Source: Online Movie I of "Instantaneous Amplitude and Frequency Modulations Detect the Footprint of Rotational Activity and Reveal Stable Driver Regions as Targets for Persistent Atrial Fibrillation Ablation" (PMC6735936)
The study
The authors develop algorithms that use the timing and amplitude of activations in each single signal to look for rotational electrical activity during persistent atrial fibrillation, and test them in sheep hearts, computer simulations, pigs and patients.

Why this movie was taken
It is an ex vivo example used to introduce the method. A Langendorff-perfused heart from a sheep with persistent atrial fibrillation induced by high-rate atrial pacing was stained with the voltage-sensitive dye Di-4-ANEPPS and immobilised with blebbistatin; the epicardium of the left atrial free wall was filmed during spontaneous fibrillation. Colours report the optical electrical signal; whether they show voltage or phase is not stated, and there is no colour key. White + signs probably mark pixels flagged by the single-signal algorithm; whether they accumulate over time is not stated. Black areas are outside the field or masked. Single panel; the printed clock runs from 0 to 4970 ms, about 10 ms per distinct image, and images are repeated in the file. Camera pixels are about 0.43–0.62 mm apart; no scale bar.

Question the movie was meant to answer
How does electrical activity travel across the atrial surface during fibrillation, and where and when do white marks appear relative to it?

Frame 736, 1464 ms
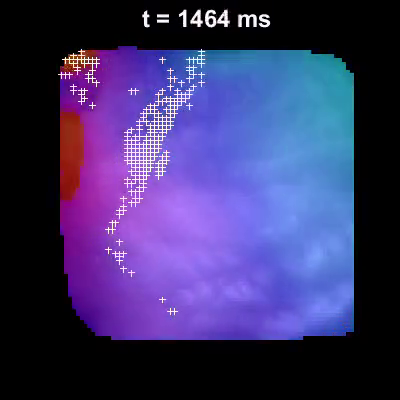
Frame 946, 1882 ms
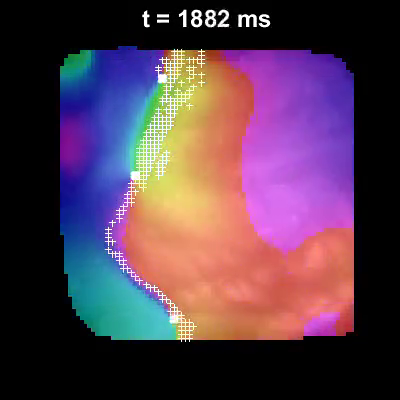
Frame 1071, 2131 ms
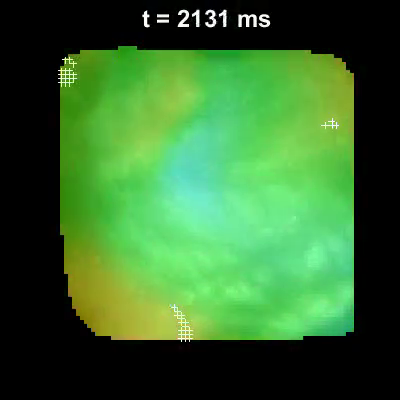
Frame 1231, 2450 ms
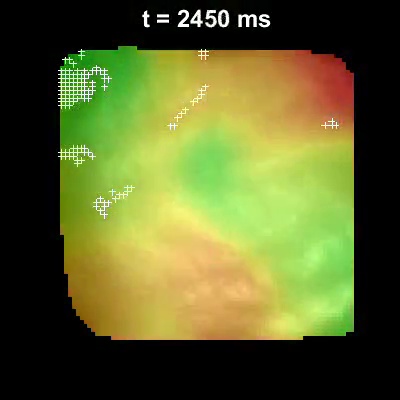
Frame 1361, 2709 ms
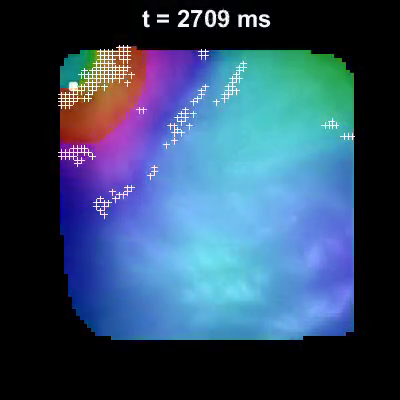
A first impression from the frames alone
Single-signal flags appear in smoothly graded tissue several beats before conduction block forms there. Frames: flags appear while neighbouring myocytes still share a smooth gradient. An abrupt boundary with singularities forms on the same track later (1355 before 1813 ms; 2669 before 2918; 3616 before 3954). In my earlier count, about 80% of newly flagged sites in smooth tissue lay within about 2 mm of an abrupt boundary in the next 500 ms, against 25-36% after time shifts. Inference: beat-to-beat timing or amplitude instability (possibly alternans, Wenckebach-like prolongation or electrotonic notching) may mark tissue about to fail. The flags would then report vulnerability as well as current rotation. Caveat: few independent episodes, and the flag computation may use later beats.

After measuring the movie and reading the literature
Rotor flags look predictive because they are backdated
In six of six sheep movies white marks appear in smoothly conducting atrial tissue about one or two beats before block forms there, but the algorithm marks the whole run-up once the event has qualified, so the apparent forecast is largely built in, and the paper's supplement already describes it as anticipation.

One limit first: the decisive test, running the authors' full detector on past samples only, needs optical amplitude, which a phase movie does not contain.

During fibrillation in these sheep atria, white marks often appear on smoothly conducting tissue, and an abrupt phase boundary forms there soon after. This is real. In the first movie 75% of 1343 flag runs that began in smooth tissue were followed within 500 ms by a boundary within about 2 mm, against 28% after time shifts; the order repeats in all five other movies opened. Recomputed singularities match the drawn dots at about 99%. But the lead is short: median 1.5 cycles to a boundary and 0.7 cycle to a singularity, and only 51% of flags get a singularity.

The lead does not show that flags sense vulnerable tissue. The algorithm seeks several beats of rising frequency and falling amplitude that end near zero amplitude, then labels the run from its start. Online Figures I and III shade it from a full-size action potential to the rotation centre. Amplitude is scaled by the 5-s maximum.

The movies agree. In five of six, flags appear 10-30 ms after the clock starts, although the criteria need two to four cycles. Later on, only 1-11% of smooth-tissue onsets had three completed shortenings behind them, much like random times at the same pixels (2-10%); mean later shortenings exceeded chance in six of six movies, though negligibly in one.

A past-only alarm from the frequency half alone was weak. In the main movie a boundary followed 24%, against 16% at matched sites and 18% at matched times. Across movies it beat matched sites in five of six but matched times in only three. In the main movie, alarms that also carried a flag were followed in 96%, those without in 20%. One movie (s008) fits less well: 38% of only 16 flagged alarms. Flags delayed three cycles still gave 28-63%, but remain selected by their future. A weak true precursor is therefore not excluded.

The suggested physiology fits poorly: Condition A requires shortening and steady amplitude loss, not Wenckebach-like prolongation or alternation; raw action potentials were not available to test it. An approaching scroll-wave filament, the authors' reading, fits better but is not proven by the flags.

The observation is already printed: the supplement says the algorithm "usually anticipates the presence of phase singularities", and Fig. 4C shows it. What I add, for these six movies only, is a caution: that anticipation is largely built into the labelling.

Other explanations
1. Real approach of a drifting scroll-wave filament (Doppler plus falling amplitude), the authors' reading. For: falling amplitude with shortening over several beats in Fig. 2A, Fig. 4C and Online Fig. IV; location-matched excess of past-only alarms in 5 of 6 movies. Against: in the displayed flags it cannot be separated from backdating. It may coexist with backdating; probability that a causal version keeps useful lead, about 25%.
2. Tissue vulnerability: alternans, Wenckebach-like prolongation or notching (first reader). For: nothing direct; raw action potentials are not available, so untested. Against: Condition A demands steady SHORTENING and monotone amplitude fall, not prolongation or alternation; beats before onset are no more ordered than at random times. About 5%.
3. Fixed sites that block repeatedly. For: bands recur in one region; shift baselines reach 45% in s009. Against: time shifts at the same sites fall to 28% in the main movie. Contributes, not the main cause.
4. Decoding or compression artefact. Against: 99% PS agreement and the same result in six movies. Under 3%.

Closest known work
PMC6735936 (source; opened): the same phenomenon, stated as anticipation by an approaching filament. Left as new here: a measured lead with time-shift controls, and evidence that displayed onsets precede the beats that qualify them.
PMC5792589 (opened; nearest other paper): predicts where wavebreaks start from information measures in a simulated paced lattice. Same aim; no optical fibrillation data, different metric.
PMC7607254 (not opened; abstract): optical wave similarity; temporal changes in action potential shape both predict and follow arrhythmia.
PMC7034916 (not opened; abstract): beat-to-beat electrogram divergence linked to epicardial wavebreaks in rabbit ventricle.

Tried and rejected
A 60-degree boundary criterion saturates the shift control (96% against 81%) and was replaced by 90 degrees and by PS. Counting shortenings with a 3-ms allowance at onset was ambiguous and was replaced by per-beat alarms and by onset counts against random times at the same pixels. The first pooled run gave no output and was repeated. Delaying flags by 3 cycles is not truly causal and is reported only as a bound. Pixels within a movie are not independent; the independent unit is the movie (six, five sheep), one recording each except two from sheep 2.

